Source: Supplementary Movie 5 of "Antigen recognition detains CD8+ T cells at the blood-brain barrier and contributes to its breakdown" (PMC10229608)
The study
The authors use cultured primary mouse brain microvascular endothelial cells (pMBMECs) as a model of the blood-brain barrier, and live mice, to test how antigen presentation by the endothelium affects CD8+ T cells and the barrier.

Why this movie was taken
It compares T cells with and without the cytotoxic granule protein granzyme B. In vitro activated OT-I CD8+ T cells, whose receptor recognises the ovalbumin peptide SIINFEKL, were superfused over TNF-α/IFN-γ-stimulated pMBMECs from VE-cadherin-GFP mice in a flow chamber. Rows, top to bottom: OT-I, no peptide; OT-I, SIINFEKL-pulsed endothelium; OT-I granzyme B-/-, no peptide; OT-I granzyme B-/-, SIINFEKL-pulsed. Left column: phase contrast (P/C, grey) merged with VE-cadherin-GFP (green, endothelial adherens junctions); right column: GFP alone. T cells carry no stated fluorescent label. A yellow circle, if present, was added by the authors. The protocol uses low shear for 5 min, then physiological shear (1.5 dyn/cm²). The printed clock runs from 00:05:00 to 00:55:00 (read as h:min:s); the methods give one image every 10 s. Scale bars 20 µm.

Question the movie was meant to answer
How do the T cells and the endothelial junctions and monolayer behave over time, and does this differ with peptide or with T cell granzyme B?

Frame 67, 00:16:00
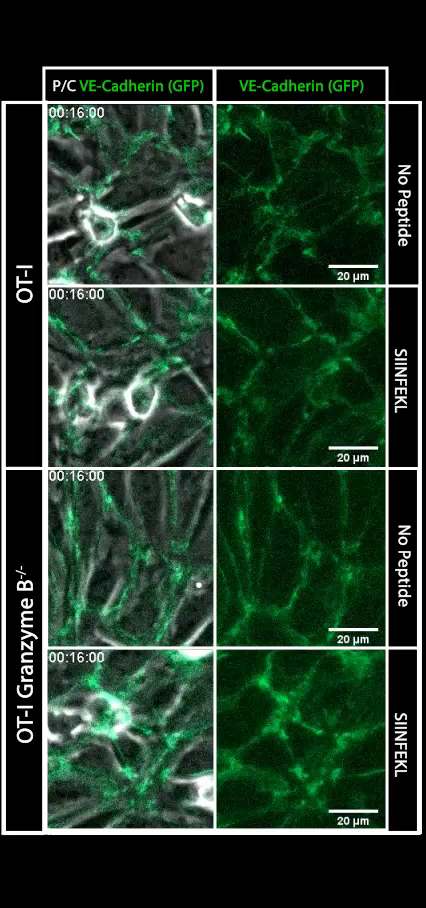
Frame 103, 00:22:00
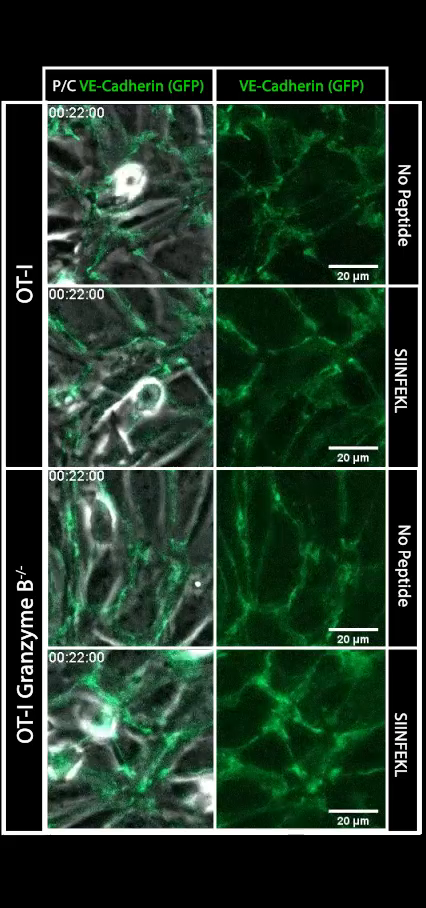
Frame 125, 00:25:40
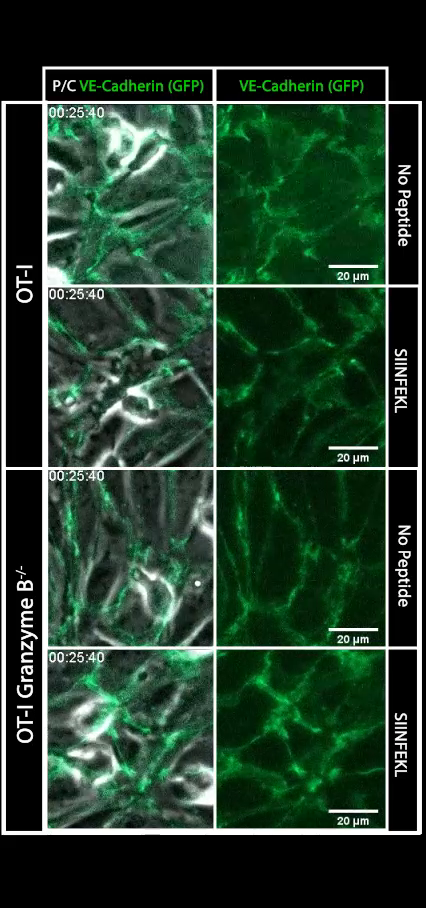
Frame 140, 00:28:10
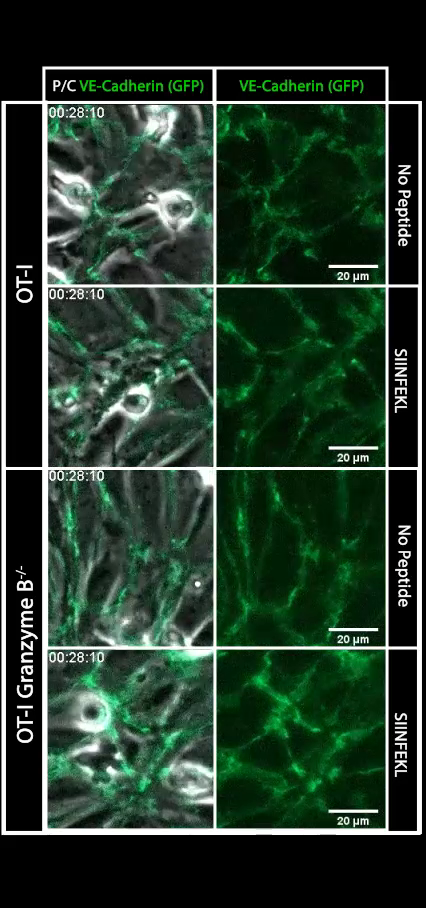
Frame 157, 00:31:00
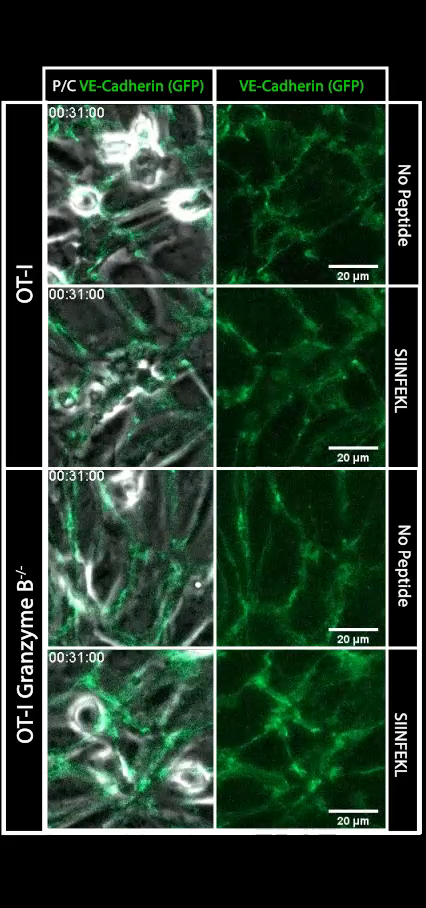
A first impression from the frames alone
Endothelial injury comes in two reversible waves of dark vesicles before collapse. Seen: dark, bright-edged vesicles fill one patch from about 17:00, largely subside by about 20:30, return from about 24:00, then become fine by 28:10. Overt condensation starts only after 35:00. Known: perforin pores trigger calcium entry and membrane repair, and CTL hits can be sublethal and additive. Inference: the endothelial cell may survive a first attack and fail after a second. The vesicles could be blebs, repair vacuoles or macropinosomes. T cells moving under the layer could give a similar texture.

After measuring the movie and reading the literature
Dark speckles do not show two injury waves
In one patch of brain endothelium, coarse dark lumps appear, fade and return before the cell collapses, but fine graininess never goes away in between and the first episode coincides with a killer T cell losing its bright outline, so two reversible bouts of injury are not shown and T cells under the layer are a likely, unproven, contributor.

The dark bodies cannot be identified: T cells in this movie are unlabelled and the endothelium carries no injury reporter. My tracking test did not show a single body moving from the left T cell across the patch. What follows concerns one patch in one movie.

The texture change is real. In the phase channel the patch fills with dark, bright-rimmed lumps from about 17:00, looks calmer at 21-24 min, and is lumpy again from about 25 min. With bright T cells masked, coarse texture is 13.3, 17.6, 13.8, 17.0 against frame noise of about 0.45. Focus, drift and the upper neighbouring cell do not explain it.

Two reversible waves of injury are not supported. Fine dark spots rise from about 10 to 16 per 1,000 px, stay at 13-14 in the gap and reach 23 later; the reader named continuous granularity as a refutation. The dark area averages 347 px in the first episode but 111 px in the second, inside the earlier range of 34-199. Two texture peaks occur in 79 of 106 windows of the no-peptide row, so they do not indicate injury.

T cells under the layer probably contribute to the first episode. The left T cell's bright area falls from about 590 to 190 px as the dark area peaks, darkness begins on its side, and the lumps merge into a smooth T-cell-sized sheet. The same laboratory uses bright-to-dark change as its sign of transmigration, and about half of arrested OT-I cells still cross after probing on peptide-pulsed endothelium. In Movie 3, labelled regions without a halo are darker than their surroundings in 29 of 33 (control peptide) and 22 of 28 (SIINFEKL) at frame 150. But darker and rougher together holds in only 17 of 33 and 14 of 28. Also against this reading, darkness reaches both ends of the patch almost together, and the correlation with T cell fading vanishes over a longer window.

A fine endothelial granularity that grows into collapse is the other part. In Movie 4, vesicle clusters accumulate without visible remission in 3 of 3 crops; an automatic search flagged 16 of 65 windows, but the field shifts, so it settles nothing.

I give the mixed reading about 52%, continuous endothelial blebbing alone 25%, two waves 12%. The paper reports disruption and endpoint apoptosis, not this sequence. Additive sublethal damage is known in tumour cells. Labelled T cells plus an endothelial calcium or dye-entry reporter would decide.

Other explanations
1. One continuous endothelial vacuolation or blebbing process without a T cell beneath, about 25%. For: fine spots persist and rise; dark area arises at several places almost at once; vesicle clusters at Movie 4 killing sites. Against: single smooth lens; coincident T cell fading.
2. Two reversible waves of injury and repair (first reader), about 12%. For: coarse texture returns close to baseline between episodes; serial sublethal hits are shown in tumour cells. Against: fine spots do not return to baseline; episode 2 dark area is within pre-event range; no injury read-out.
3. Retracting endothelial edge, about 8%. For: similar dark patch beside a T cell in Movie 4, frames 188-218; GFP corner gap looks wider from about 20 min (by eye). Against: patch regains grey texture.
4. Focus, drift or compression, about 3%. Against: checks.
Specificity: at least two texture peaks occur in 79/106 windows (no-peptide wild type), 38/108 (this row), 25/135 (granzyme B-/- no peptide) and 21/118 (granzyme B-/- SIINFEKL), so two peaks alone do not indicate injury. That T cell movement causes the peaks in the no-peptide rows is inference.

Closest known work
Nearest: PMC8410835 (opened, passages): CTL deliver serial, reversible, perforin-dependent hits to tumour cells that add up to death (median 18 min between hits in B16F10; damage half-life about 57 min). Same: sublethal hits before death. Differs: tumour cells, calcium and damage reporters.
PMC11999694 (opened, passages): same laboratory's pMBMEC flow assay; transmigrated T cell parts change from phase bright to phase dark, and some cells retract. Same look as part of episode 1; no killing.
PMC8121105 (opened, passages): subendothelial T cell protrusions and junction gaps in VE-cadherin-GFP pMBMECs. CD4 T cells.
PMC10229608 (source, opened): antigen-dependent disruption and apoptosis.
PMC4457820 (not opened, abstract only): CD8 killing of brain endothelium cross-presenting malaria antigen.
Left as new: only the unlabelled time course of fine granularity in one endothelial cell, about 18 min before condensation.

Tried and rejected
Rectangle texture score included T cell edges; replaced by masked polygon. Lower-right control rectangle in a check also peaked at about 20 and 25 min, probably from T cell edges; rejected as control. Two-peak search in the main movie: non-specific. Left T cell correlation: holds only at onset. Tracking of the dark area: left side starts first but no travelling body. Per-region Movie 3 test: darkness supported in most regions, roughness in about half to two thirds, both together in about half; the pooled pixel means overstated this. Movie 4 window search: 16 of 65 positive but invalid because the field shifts. Medium and coarse spot counts: no clear change. Right-hand neighbour controls in a check: one has a high baseline (13-19), neither rises with the patch.

